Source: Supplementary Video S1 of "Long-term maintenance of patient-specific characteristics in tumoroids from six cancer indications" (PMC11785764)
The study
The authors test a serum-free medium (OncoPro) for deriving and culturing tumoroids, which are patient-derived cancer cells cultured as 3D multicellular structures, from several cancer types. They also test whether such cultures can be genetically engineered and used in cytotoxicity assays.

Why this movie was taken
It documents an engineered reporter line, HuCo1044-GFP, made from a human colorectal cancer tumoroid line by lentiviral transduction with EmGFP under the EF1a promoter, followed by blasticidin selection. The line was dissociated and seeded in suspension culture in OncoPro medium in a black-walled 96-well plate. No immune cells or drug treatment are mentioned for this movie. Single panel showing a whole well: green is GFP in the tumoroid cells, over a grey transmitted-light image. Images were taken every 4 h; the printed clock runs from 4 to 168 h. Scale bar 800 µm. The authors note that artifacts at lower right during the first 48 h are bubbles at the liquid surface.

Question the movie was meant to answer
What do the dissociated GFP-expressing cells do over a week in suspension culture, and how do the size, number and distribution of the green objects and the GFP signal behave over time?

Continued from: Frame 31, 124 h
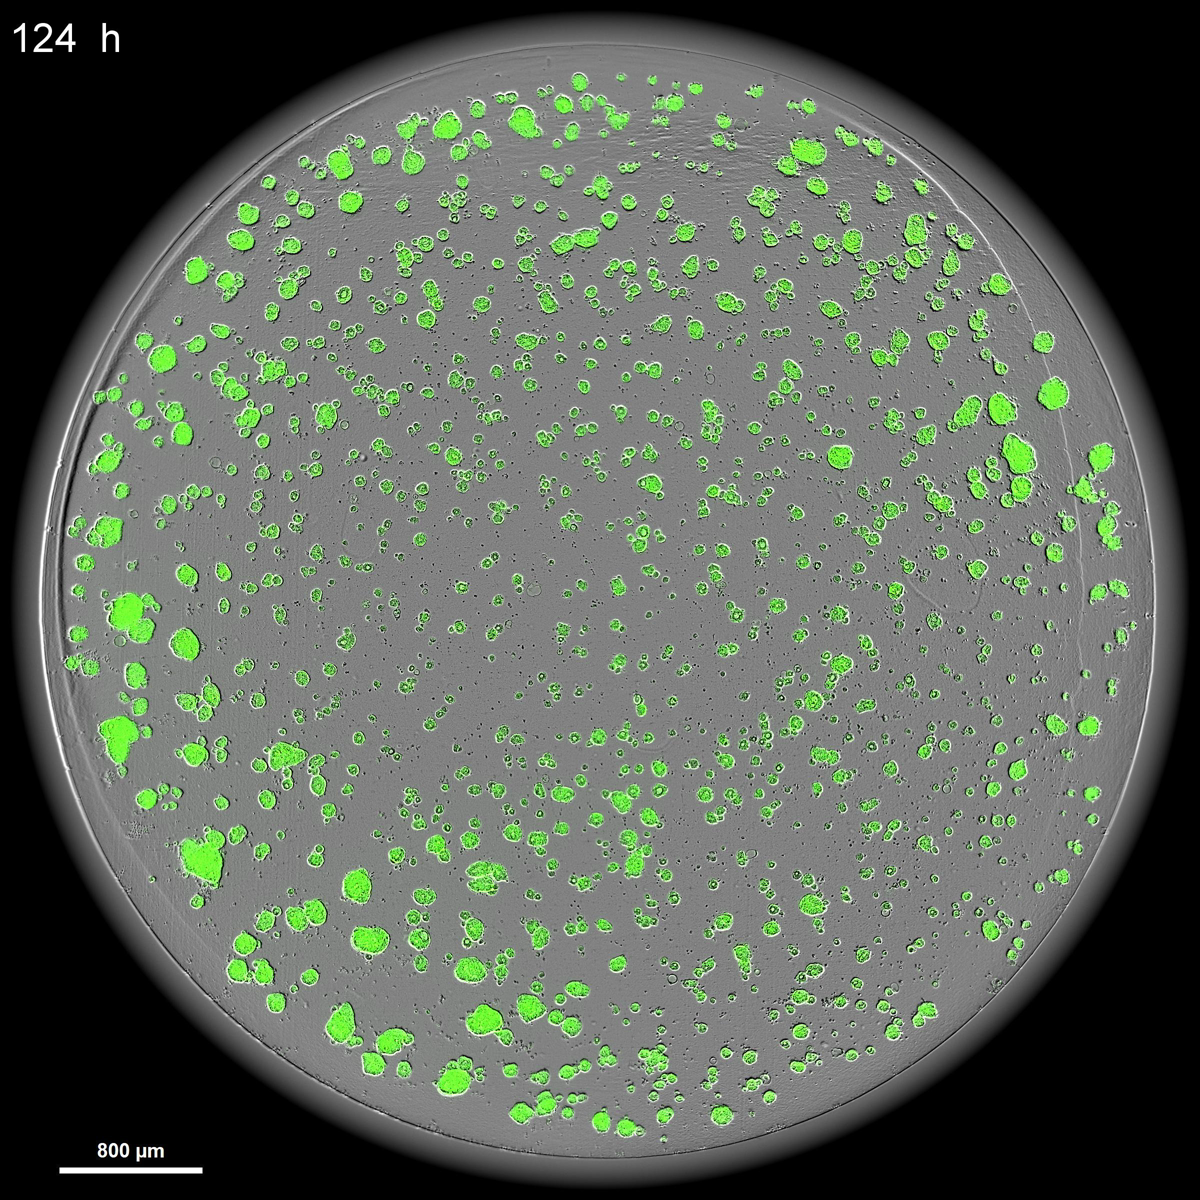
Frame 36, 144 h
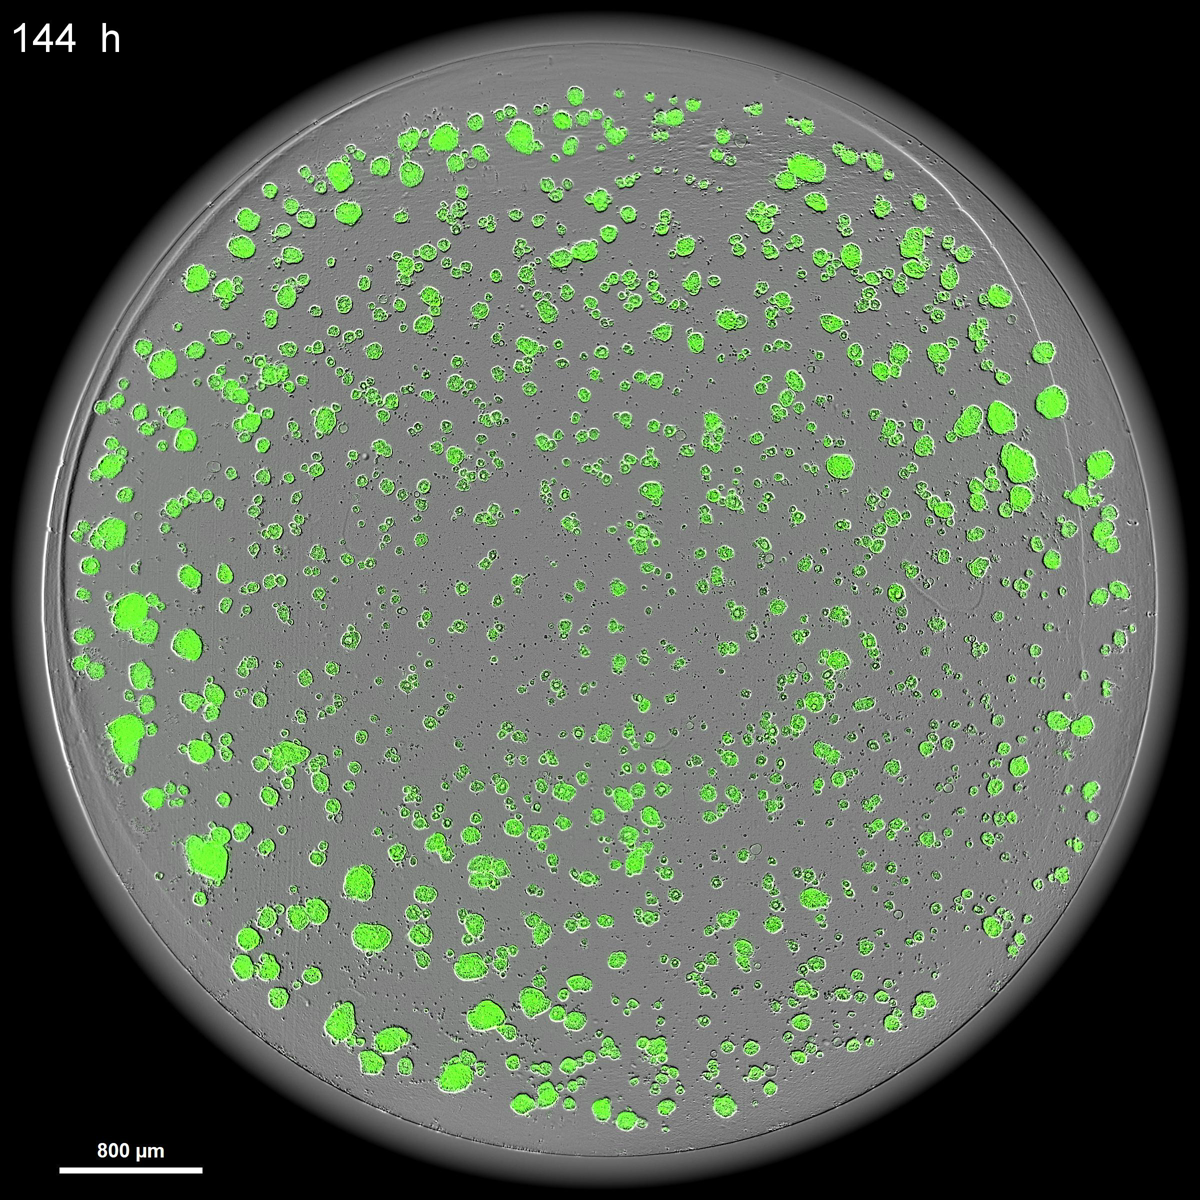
The tumoroids remain cohesive bodies that are still slowly growing, and the abrupt event of this interval is a second collective step inward. Between 140 and 144 h, after two days of near-stable positions, upper-rim tumoroids move about 75 µm toward the centre (up to 90 µm), lower-rim ones about 30 µm, those at the sides little more than 10 µm, and central ones barely at all. Marks on the plastic stay put, so the movement is real. It repeats the uneven pattern of the step at 88 to 92 h, and large and small bodies keep their neighbour arrangement, which independent migration would not produce. Plate handling, or slipping of a soft layer the tumoroids share, remains more likely.

The lobed bodies and touching groups largely survive the move intact, consistent with firm cell–cell adhesion. Separated tumoroids gain about 6% in diameter over these 20 h, near a fifth in volume if spherical, so division probably continues while widening slows further. More outlines come into contact, mostly without visible fusion into one body. GFP persists throughout the moving bodies, with no sign of widespread reporter loss.

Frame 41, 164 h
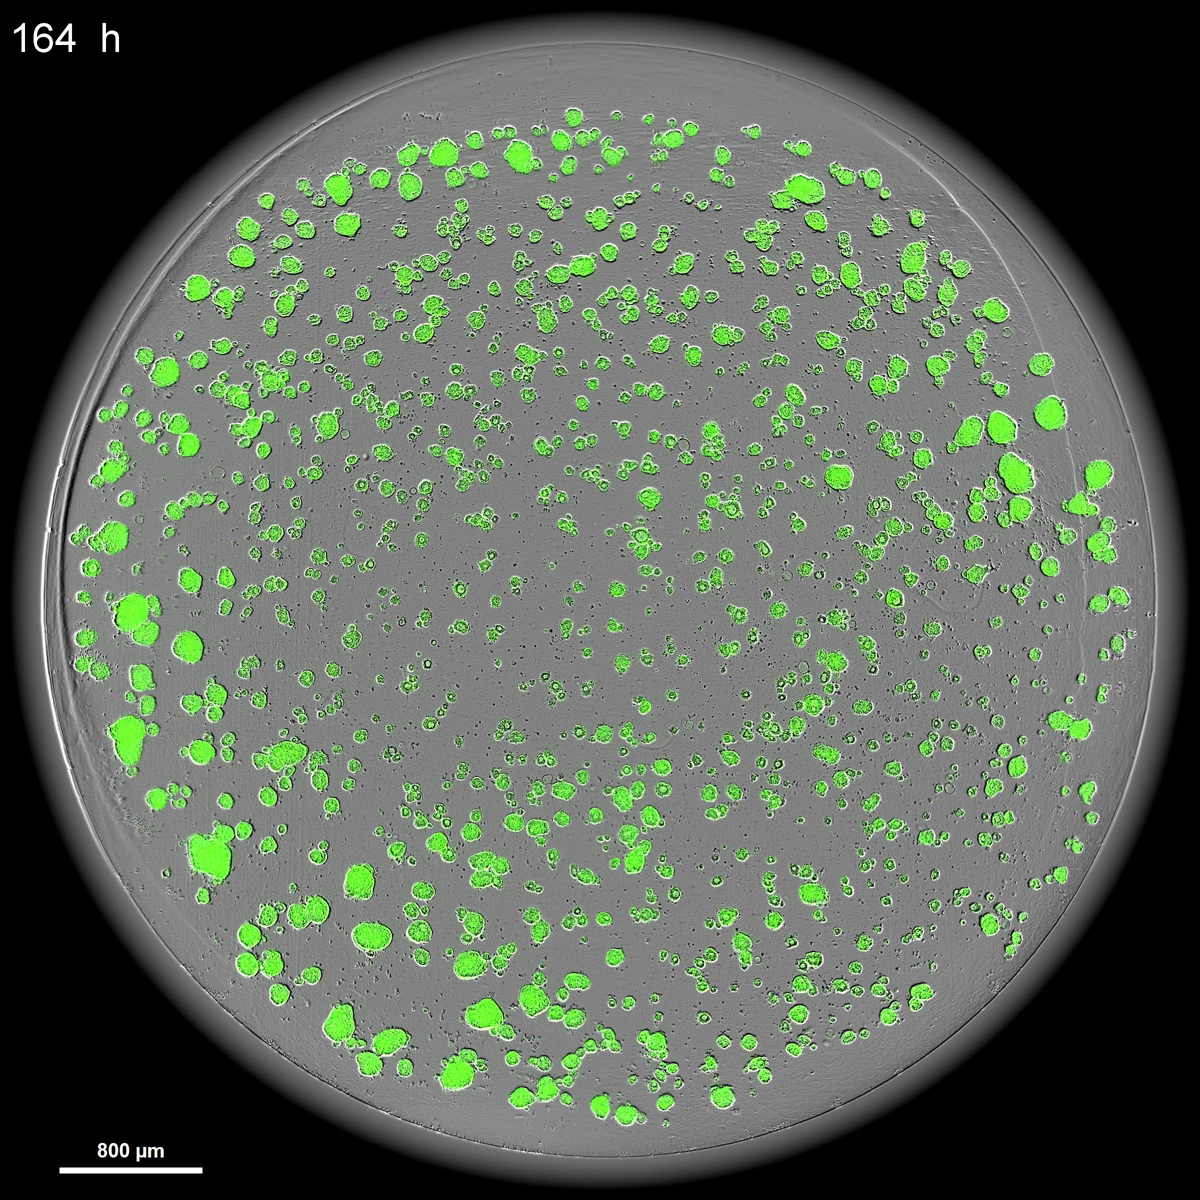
The tumoroids hold their cohesion while being carried inward again. They stay nearly still from 144 to 160 h, then by 164 h those near the upper rim have moved about 80 µm toward the centre (up to 100 µm), those at the lower rim about 30 µm, those at the sides about 12 µm, and central ones hardly at all. Large tumoroids and the small clusters among them move together and keep their neighbour arrangement, whereas some fine debris outside the upper-rim row stays stuck to the plastic. Simple fluid motion should scatter loose bodies, so the tumoroids may instead share a soft layer, perhaps matrix or secreted material, that slips over the floor and retracts. Other colorectal suspension protocols add dilute matrix (PMC8438070), but whether this well has any is not stated. Cell traction could help pull such a layer, but the abruptness leaves handling possible.

Growth is now slight: separated tumoroids widen by only about 3 to 7% over 20 h, so proliferation may be slowing or adding volume with little widening. Touching neighbours mostly keep their boundaries and the largest bodies stay lobed, so being brought closer does not trigger widespread fusion. GFP persists throughout, supporting stable reporter expression across the week.

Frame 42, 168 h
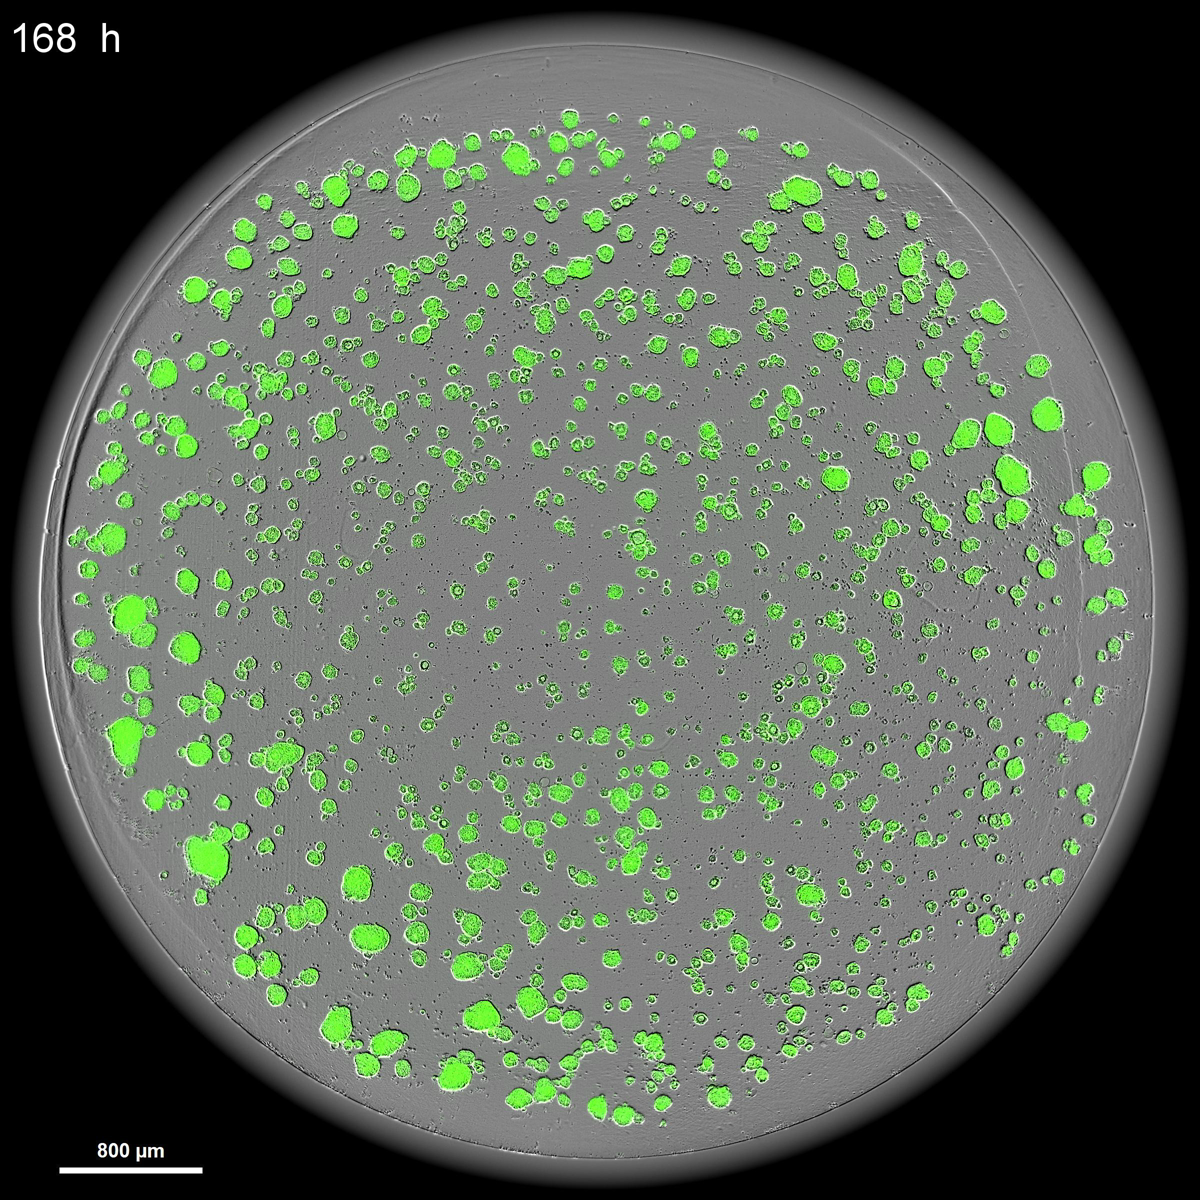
The tumoroids are essentially unchanged over these last 4 h. Their sizes, lobes and boundaries with touching neighbours match those at 164 h, and the tiny uniform offset is shared with the well wall, so it is not cell movement. The inward displacement has therefore stopped, with upper-rim tumoroids neither continuing toward the centre nor springing back. Such brief steps separated by stillness fit handling or sudden slipping of a shared soft layer better than steady pulling by the cells, though traction could build up before a slip.

The week ends with many separate, cohesive tumoroids, built first by rapid aggregation and then enlarged by slow growth that is probably proliferative. The largest remain toward the periphery and the smallest toward the centre, so seeding density still shapes the size pattern. GFP persists in large and small structures, supporting durable reporter expression, although bright signal in thick bodies cannot reveal whether their inner cells are dividing or healthy.

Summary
Colorectal tumour cells rebuilt tumoroids in two overlapping phases. At 4 h most were single cells or loose groups, crowded toward much of the rim. By 12 h many had gathered into clumps, too fast for division to explain. By 28 h the clumps were compacting, probably through cadherin adhesion and cortical tension. GFP cover was lowest near 20 h; from about 28 h, gradual enlargement became the main change. Tumoroids of 60 to 100 µm at 52 h that could be followed without an abrupt jump in size widened about 1.6-fold by 168 h, roughly a fourfold volume increase if spherical, which fits proliferation. Widening slowed from about 17% per day (52 to 76 h) to a few per cent over the last day. Fusion also added size: one inner right tumoroid took in a neighbour. Contacts kept forming after 100 h, but most kept a boundary, and the largest bodies stayed lobed.

Positions were nearly stable apart from three abrupt collective steps inward, at 88–92, 140–144 and 160–164 h, largest near the upper rim. GFP persisted throughout.

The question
The movie answers this partly. Dispersed cells clearly become fewer, larger, more compact GFP-positive objects (4, 28 and 52 h), which then enlarge (52, 100 and 168 h). Thousands of single cells and small groups give way to about six hundred structures over 40 µm, from small clusters to a few bodies near 300 µm. The largest form toward the crowded rim and the smaller ones centrally, and the rim population later moves inward. GFP covers less floor at first, then about four times more at 160 h than at the 20 h minimum, with little change at the end, and remains in large and small structures at 168 h. The movie does not resolve division, death, expression per cell or thickness, so proliferation and stable expression are well-supported inferences.

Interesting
1. Rim tumoroids converge inward, by roughly 250 to 330 µm near the upper rim from 52 to 168 h, mostly in three steps of about 45, 75 and 80 µm. Central ones barely move, neighbours keep their arrangement, and marks on the plastic stay put. They may share a contracting or slipping layer, or handling may move them. The movement is certain, its cause is not. Compare the step times with the handling log, track beads in cell-free wells, stain for matrix, and inhibit myosin.

2. Touching tumoroids often keep a boundary for days, although early clumps merged within hours. Contacts become more frequent after 100 h, so lack of encounters does not explain this. Maturing junctions or a surface matrix may block cell mixing. I am moderately sure, because some neighbours do fuse between 52 and 124 h. Pair differently labelled tumoroids of different ages and measure mixing.

3. Small dim bodies persist beside growing tumoroids. Thin-walled pale rings with little or no GFP also appear, and one widens from about 30 to 60 µm between 76 and 168 h; a nearby GFP-positive tumoroid shows a ring-like internal outline from about 140 h. The dim bodies may be arrested or dead cells, the rings swollen remnants or thin cysts, and the internal outline a lumen. Colorectal tumoroids elsewhere mix solid and cystic forms (PMC8438070), but confidence here is low. Confocal imaging with death, proliferation and apical markers would separate these possibilities.

